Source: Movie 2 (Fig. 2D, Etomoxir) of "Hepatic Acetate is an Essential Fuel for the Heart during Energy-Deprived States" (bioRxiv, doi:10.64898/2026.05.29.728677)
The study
The authors ask which circulating metabolites the mouse heart can use when nutrients are scarce. They use fasted mice, isolated perfused hearts and cultured primary cardiomyocytes, and test the effect of adding acetate.

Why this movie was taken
It is one of a set recording spontaneous beating of primary cardiomyocytes isolated from neonatal mice (postnatal day 1-3). For this figure, cells were kept for 6 h in energy-restricted medium: glucose-free, with 40 µM etomoxir, a drug used to limit fatty acid use, with or without acetate. The on-screen label says only "Etomoxir", so this is presumably the condition without acetate. A single field is filmed by transmitted light on an inverted microscope; no fluorescent marker is described. The printed clock runs from 00:00:00 to 00:00:17, apparently 17 s, over 145 frames. Scale bar 40 µm, according to the figure legend.

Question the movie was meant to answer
Do cardiomyocytes in this condition beat spontaneously, and if so, where in the field, how often and how regularly?

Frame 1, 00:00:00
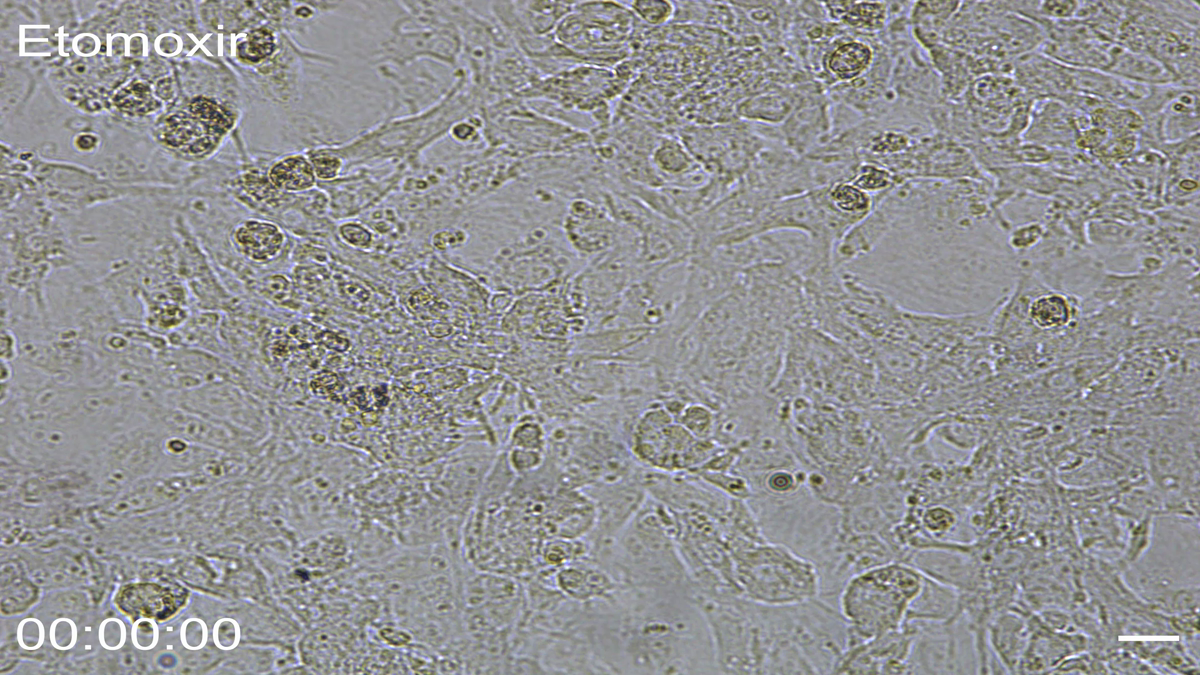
These are neonatal mouse cardiomyocytes, probably mixed with some fibroblasts, in a patchy sheet. Such cells normally fire on their own: a spontaneous depolarisation opens calcium channels, calcium released from the sarcoplasmic reticulum makes the myofibrils shorten, and pumping it back relaxes them. Gap junctions pass the impulse on, so connected cells beat together. Myosin, SERCA and the sodium pump all spend ATP, supplied mostly by mitochondria. Here the cells have no external glucose, and etomoxir blocks CPT1, the entry step for long-chain fatty acids into mitochondria. That leaves glycogen, amino acids and whatever else the medium holds. Beating therefore tests whether these reserves can still pay for excitation and contraction, presumably without acetate.

After 6 h, much of the sheet is still attached: flat, spread cells touch across most of the field, including the granular layer in the close-up, leaving smooth cell-free gaps. Contact makes electrical coupling possible but does not prove it. Scattered round, dark, granular cells, some in clusters, have probably detached or are dying, though starvation, drug toxicity and isolation damage cannot be told apart without a control. Transmitted light shows neither calcium nor ATP, and one still cannot reveal beating; the evidence will be rhythmic displacement of cell edges and granules.

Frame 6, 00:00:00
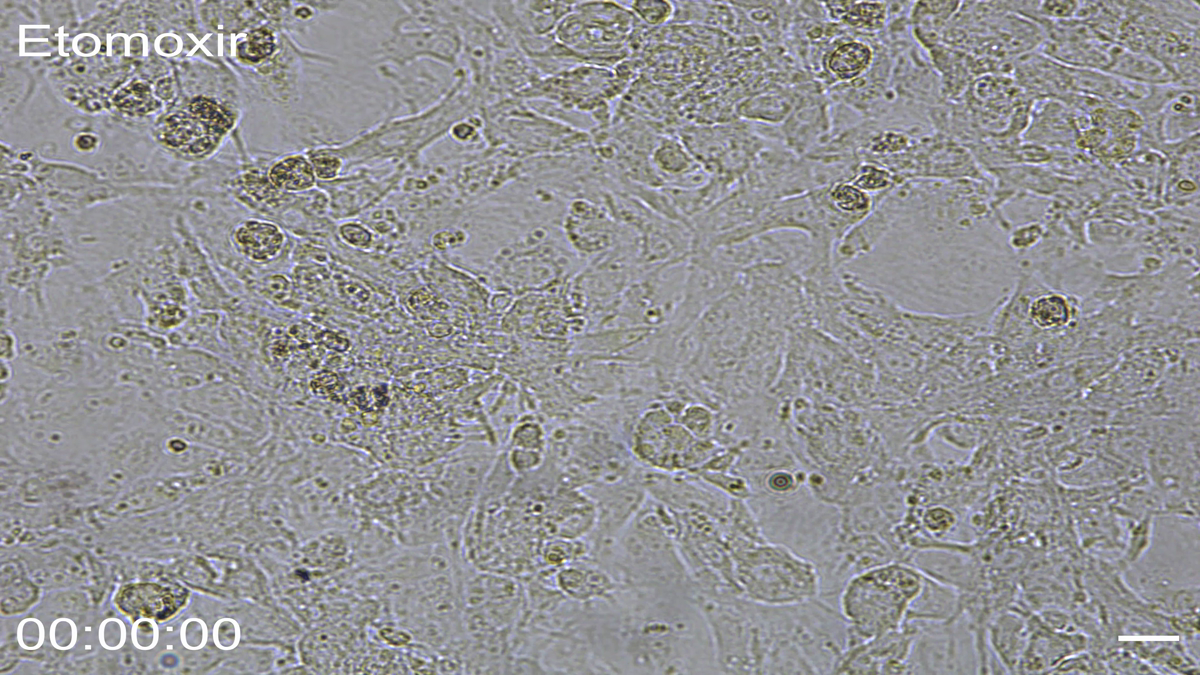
A small group of cardiomyocytes is contracting from the outset, while the rest of the sheet rests. In a crowded granular patch beyond the paired rounded cells that sit on the gap's border, granules on opposite sides move about 1 µm toward each other, spring back, and move again, twice within the first 0.6 s. Inward movement followed by recoil is what shortening and relaxing myofibrils produce, so these cells can still release calcium, cycle myosin and pump calcium back, all of which need ATP. The bright-edged cell past the large vacuolated cell, cut by the field border, also twitches once.

The thin rim of the large gap and the dense sheet beside it do not move, so the contraction is not spreading across the culture. The still cells may be between beats, too short of ATP to fire (ATP-sensitive potassium channels could hold them too negative), injured, or fibroblasts. Half a second cannot choose between these, but complete arrest of the field is already excluded.

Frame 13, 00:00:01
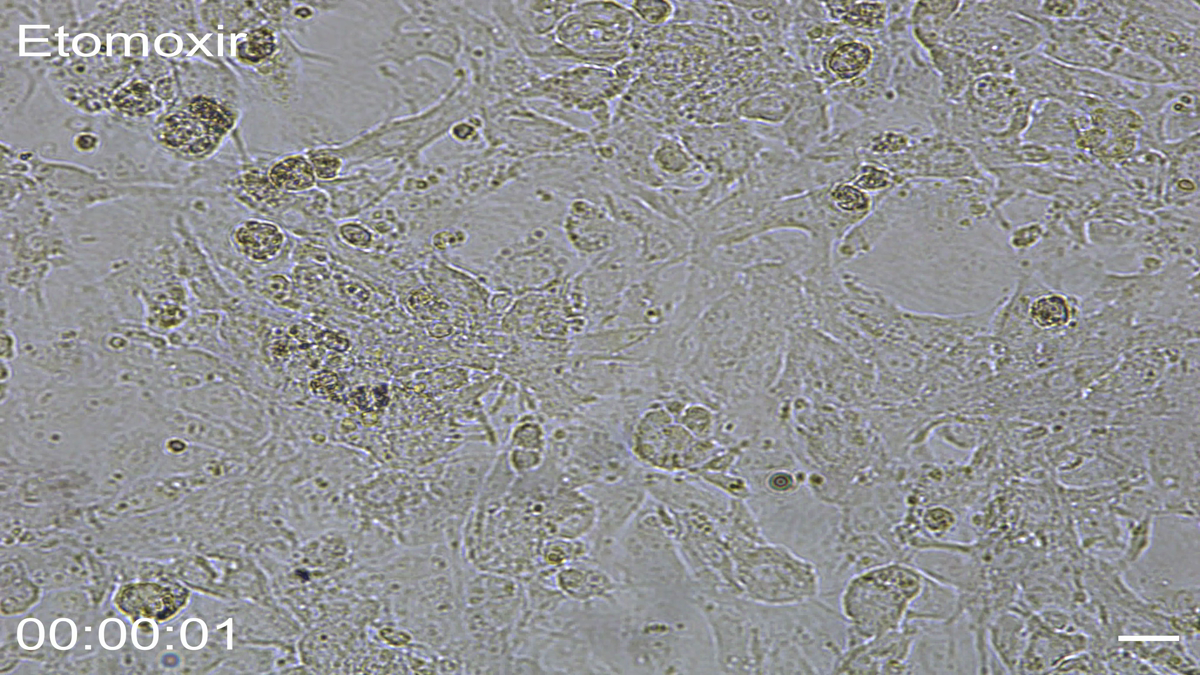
Single cardiomyocytes now twitch alone. Near 1.3 s the elongated cell below the multi-lobed cluster shifts its granules by almost 1 µm along its length, and at about the same moment the bright-edged cell past the vacuolated cell contracts. The granular patch that contracted at the start has fallen quiet, apart from its very edge.

The twitching cells lie far apart with still sheet between them, so one impulse spreading through gap junctions is an unlikely cause; each has probably fired on its own, and their near-coincidence could be chance. The movement takes about 0.1 to 0.2 s to develop, a normal speed for a neonatal heart-cell twitch, which suggests that excitation and calcium release still work where they occur. What seems scarce is the number of cells firing. The rim of the large gap, the dark granular cluster and the flat cells near it hold their positions. Silent cells that keep their spread outlines look relaxed rather than locked in rigor, in which ATP-depleted myosin would leave them short.

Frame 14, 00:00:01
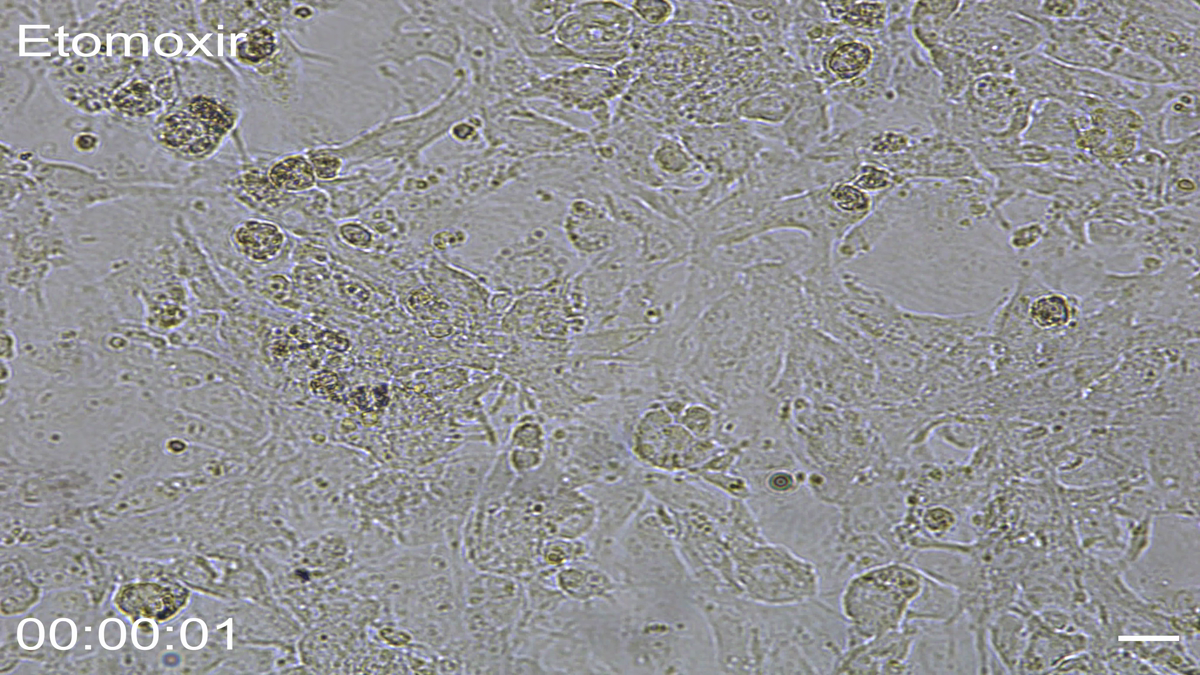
The elongated cardiomyocyte below the multi-lobed cluster relaxes: its granules, displaced a moment ago, are back at their resting positions. The whole twitch has lasted about a quarter of a second, so calcium has been cleared from the myofibrils quickly, mostly by SERCA in heart cells, and this cell still has enough ATP to relax fully. Slow or incomplete relaxation would have pointed to failing calcium removal; none is visible here.

The rounded cell beside it, the streaked sheet toward the large gap and the nearby attached particles stay put throughout. A strong contraction would usually tug its neighbours, so this one was weak or loosely attached to them, and it did not set off the cells around it. Some of those thin, spread cells are probably fibroblasts, which do not beat and conduct poorly. Broken or closed gap junctions between heart cells, which energy stress is known to favour, could isolate it in the same way.

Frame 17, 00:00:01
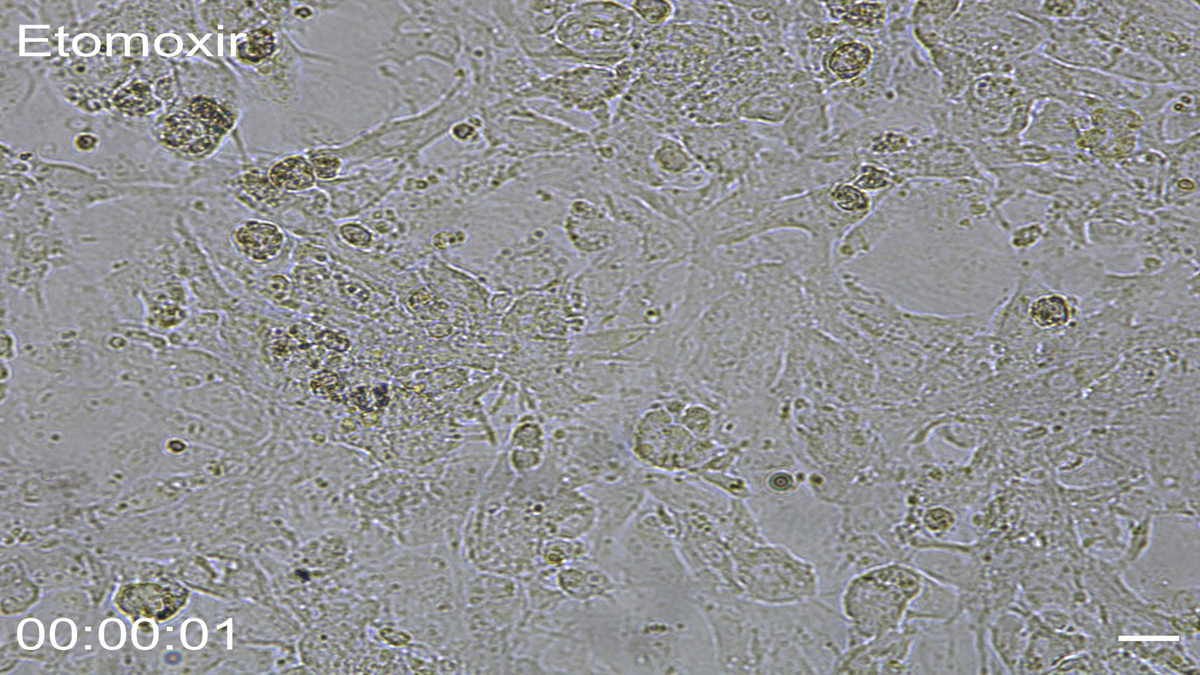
The granular patch beyond the gap's paired rounded cells starts to contract again just before two seconds. Granules along its side nearest the flat sheet move nearly 1 µm, after more than a second of rest, while the remainder of the patch has barely begun to move. A resting heart-cell group that restarts like this has probably depolarised or released stored calcium on its own; the movie reports neither voltage nor calcium.

The rim of the large gap remains still, keeping its curve with the paired rounded cells on one border and the dark one opposite. Cells at a free rim have no neighbour on one side to resist shortening, so their stillness is fair evidence that the contraction has not reached them. The cause of that silence is open. Low ATP is one candidate; etomoxir above about 10 µM is also reported to inhibit complex I and the mitochondrial adenine nucleotide carrier (PMC11402452), so the drug could limit ATP supply beyond its effect on CPT1.

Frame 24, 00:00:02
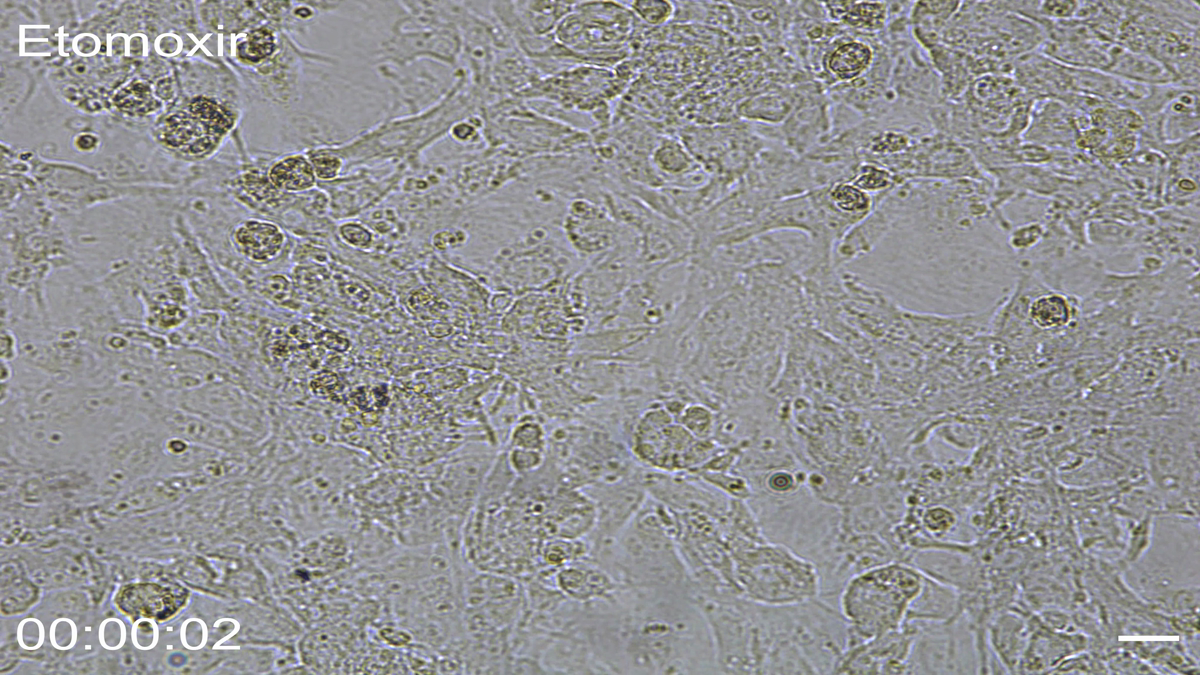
The contraction works its way across the granular patch instead of gripping it all at once. From about 1.9 to 2.2 s the side nearest the flat sheet draws together; by 2.4 s that part has let go and the movement has passed to the adjoining cell with ringed contents, roughly 100 µm away. The patch then rests. A normal action potential would cross this distance within a few milliseconds, so a delay of some 0.4 s does not fit healthy electrical spread.

Two explanations are likely. Calcium leaking from overloaded sarcoplasmic reticulum can travel as a wave and drag a contraction with it; in injured rat heart muscle such waves run near 120 µm/s with asynchronous contractions (PMC9842683), the same order as here. Or several poorly coupled cells may be firing in turn. Calcium imaging would separate them. Either way these cells show unsynchronised local activity, while the cells beside the dark cluster and the sheet around the gap stay still.

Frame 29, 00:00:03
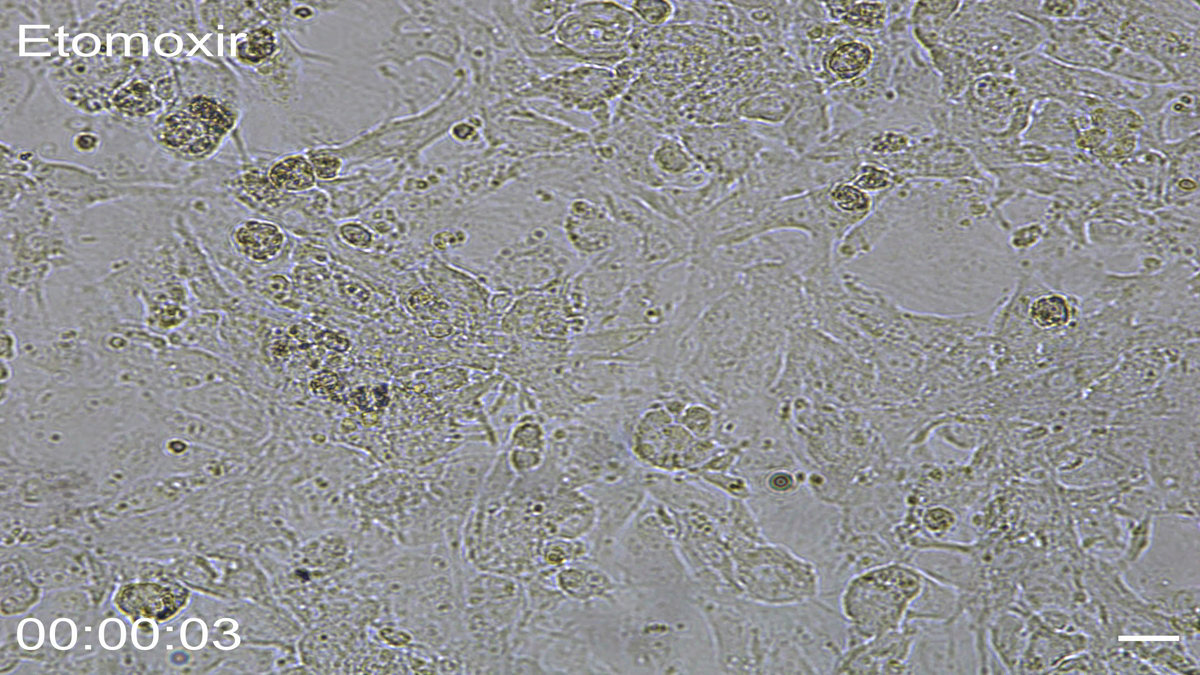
The active cardiomyocytes are between contractions through most of this interval. The granular patch rests from about 2.5 s, with only a faint stir in its adjoining ringed cell near 3.4 s, and the elongated and bright-edged cells that twitched earlier stay relaxed. The granules sit back at their resting positions, so the patch relaxes fully between bursts rather than tightening step by step.

The strand joining the large granular cluster to its rounded neighbours neither tightens nor swings, and the small branched cell below keeps its processes extended. Those dark, rounded cells are weak witnesses, since loosely attached or dying cells may not contract even when fuel is adequate.

A rest of about a second is not abnormal in itself: isolated mouse heart cells in another study beat at intervals from 0.12 to 5.3 s, about 1.1 s on average (PMC8178324). What looks unusual is how little of the sheet takes part when the contraction does come.

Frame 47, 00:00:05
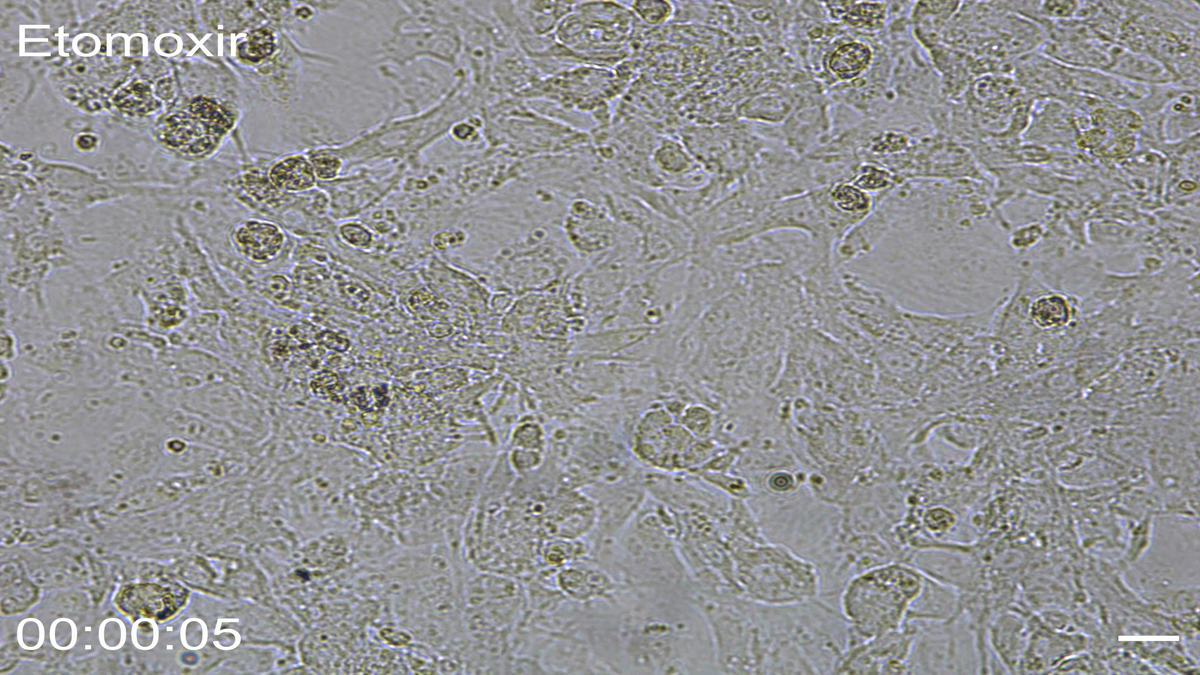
The granular patch contracts again, more widely than before. At about 3.6 to 3.7 s its opposite sides converge by about 1 µm, starting on the side nearest the flat sheet and taking in most of the patch and the ringed cell within the next tenth of a second. A few tenths later, near 4 s, the bright-edged cell past the vacuolated cell twitches on its own. Then the main sites are largely quiet up to 5.5 s, with only slight stirring.

The bursts so far began near 0.1, 1.9 and 3.6 s, which hints at a slow rhythm, but the quiet that follows has already lasted as long as the earlier intervals. The cells beside the dark cluster and around the gap do not move. Neonatal heart cells are known to lean more on glycolysis than adult ones, so losing glucose may matter as much as blocking CPT1. Firing and calcium reloading both need ATP, so scarce fuel could lengthen the pauses; that is a guess.

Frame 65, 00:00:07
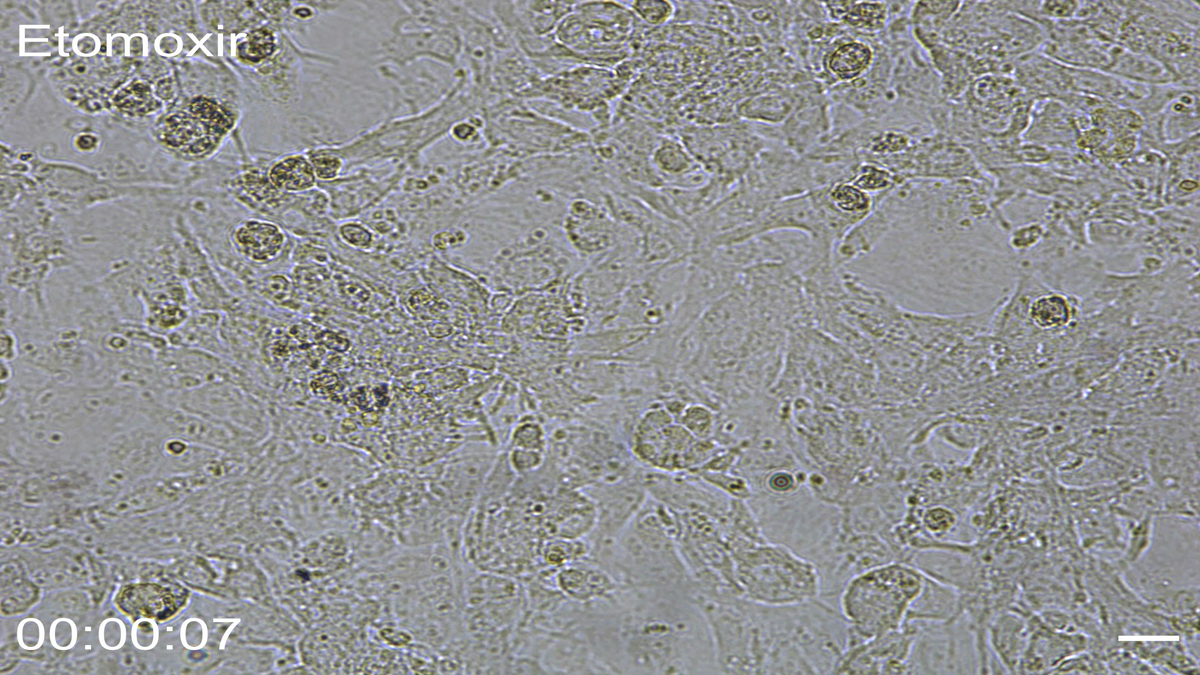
The granular patch resumes after nearly three seconds of rest, with a longer and less orderly burst. From about 6.6 to 7.4 s it contracts in several steps: a weak pull on the side nearest the flat sheet, a stronger one there, then the ringed cell, then the middle of the patch again. The centre of shortening shifts between steps, as expected if calcium is released from different places or different cells fire in turn, and not if one pacemaker drives them all.

The bright-edged cell past the vacuolated cell keeps its own time, twitching near 6.5 s and, with over 1 µm of movement, near 7.4 s. Each place therefore seems to set its own pace, which points to poor coupling as well as few active cells. The rim of the gap, the paired rounded cells and the dense sheet remain still. Uncoupled but active heart cells there would usually beat alone, so those cells are probably not firing, contract too weakly to see, or are fibroblasts.

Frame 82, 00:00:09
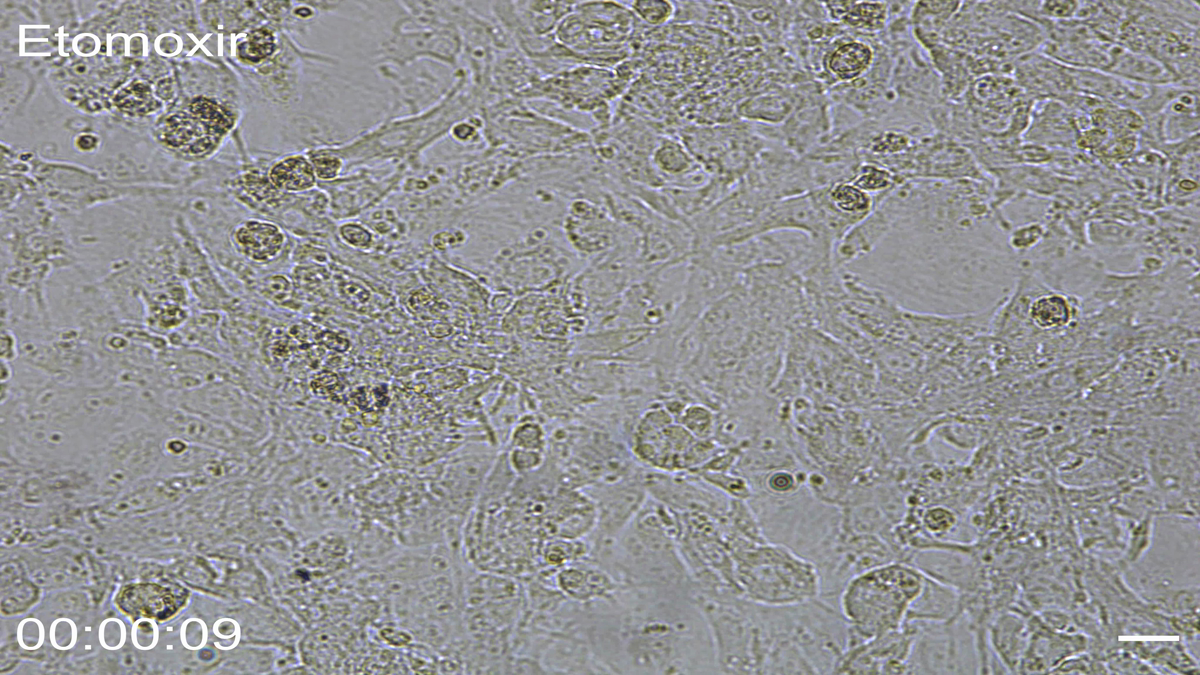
The granular patch gives one short, well-gathered contraction at about 8.4 to 8.6 s, with granules on both sides converging on one centre and recoiling within a few tenths of a second. The elongated cell below the multi-lobed cluster twitches at the end of the same burst. Its earlier twitch came while the patch was at rest, so this match may be chance rather than a signal passing between them.

Near 9.7 s the bright-edged cell contracts again, and a small rounded cell with its flat neighbours beside the dark cluster shifts slightly, by less than half a micrometre, the first movement I see there. It is too small and isolated to call beating. The strand between the large granular cluster and its rounded neighbours, and the granular sheet below, stay still.

These cells contract and relax quickly, so neither open potassium channels nor depolarisation block has silenced every cell. Either could still act in the silent majority; electrical pacing would show whether their myofibrils can respond.

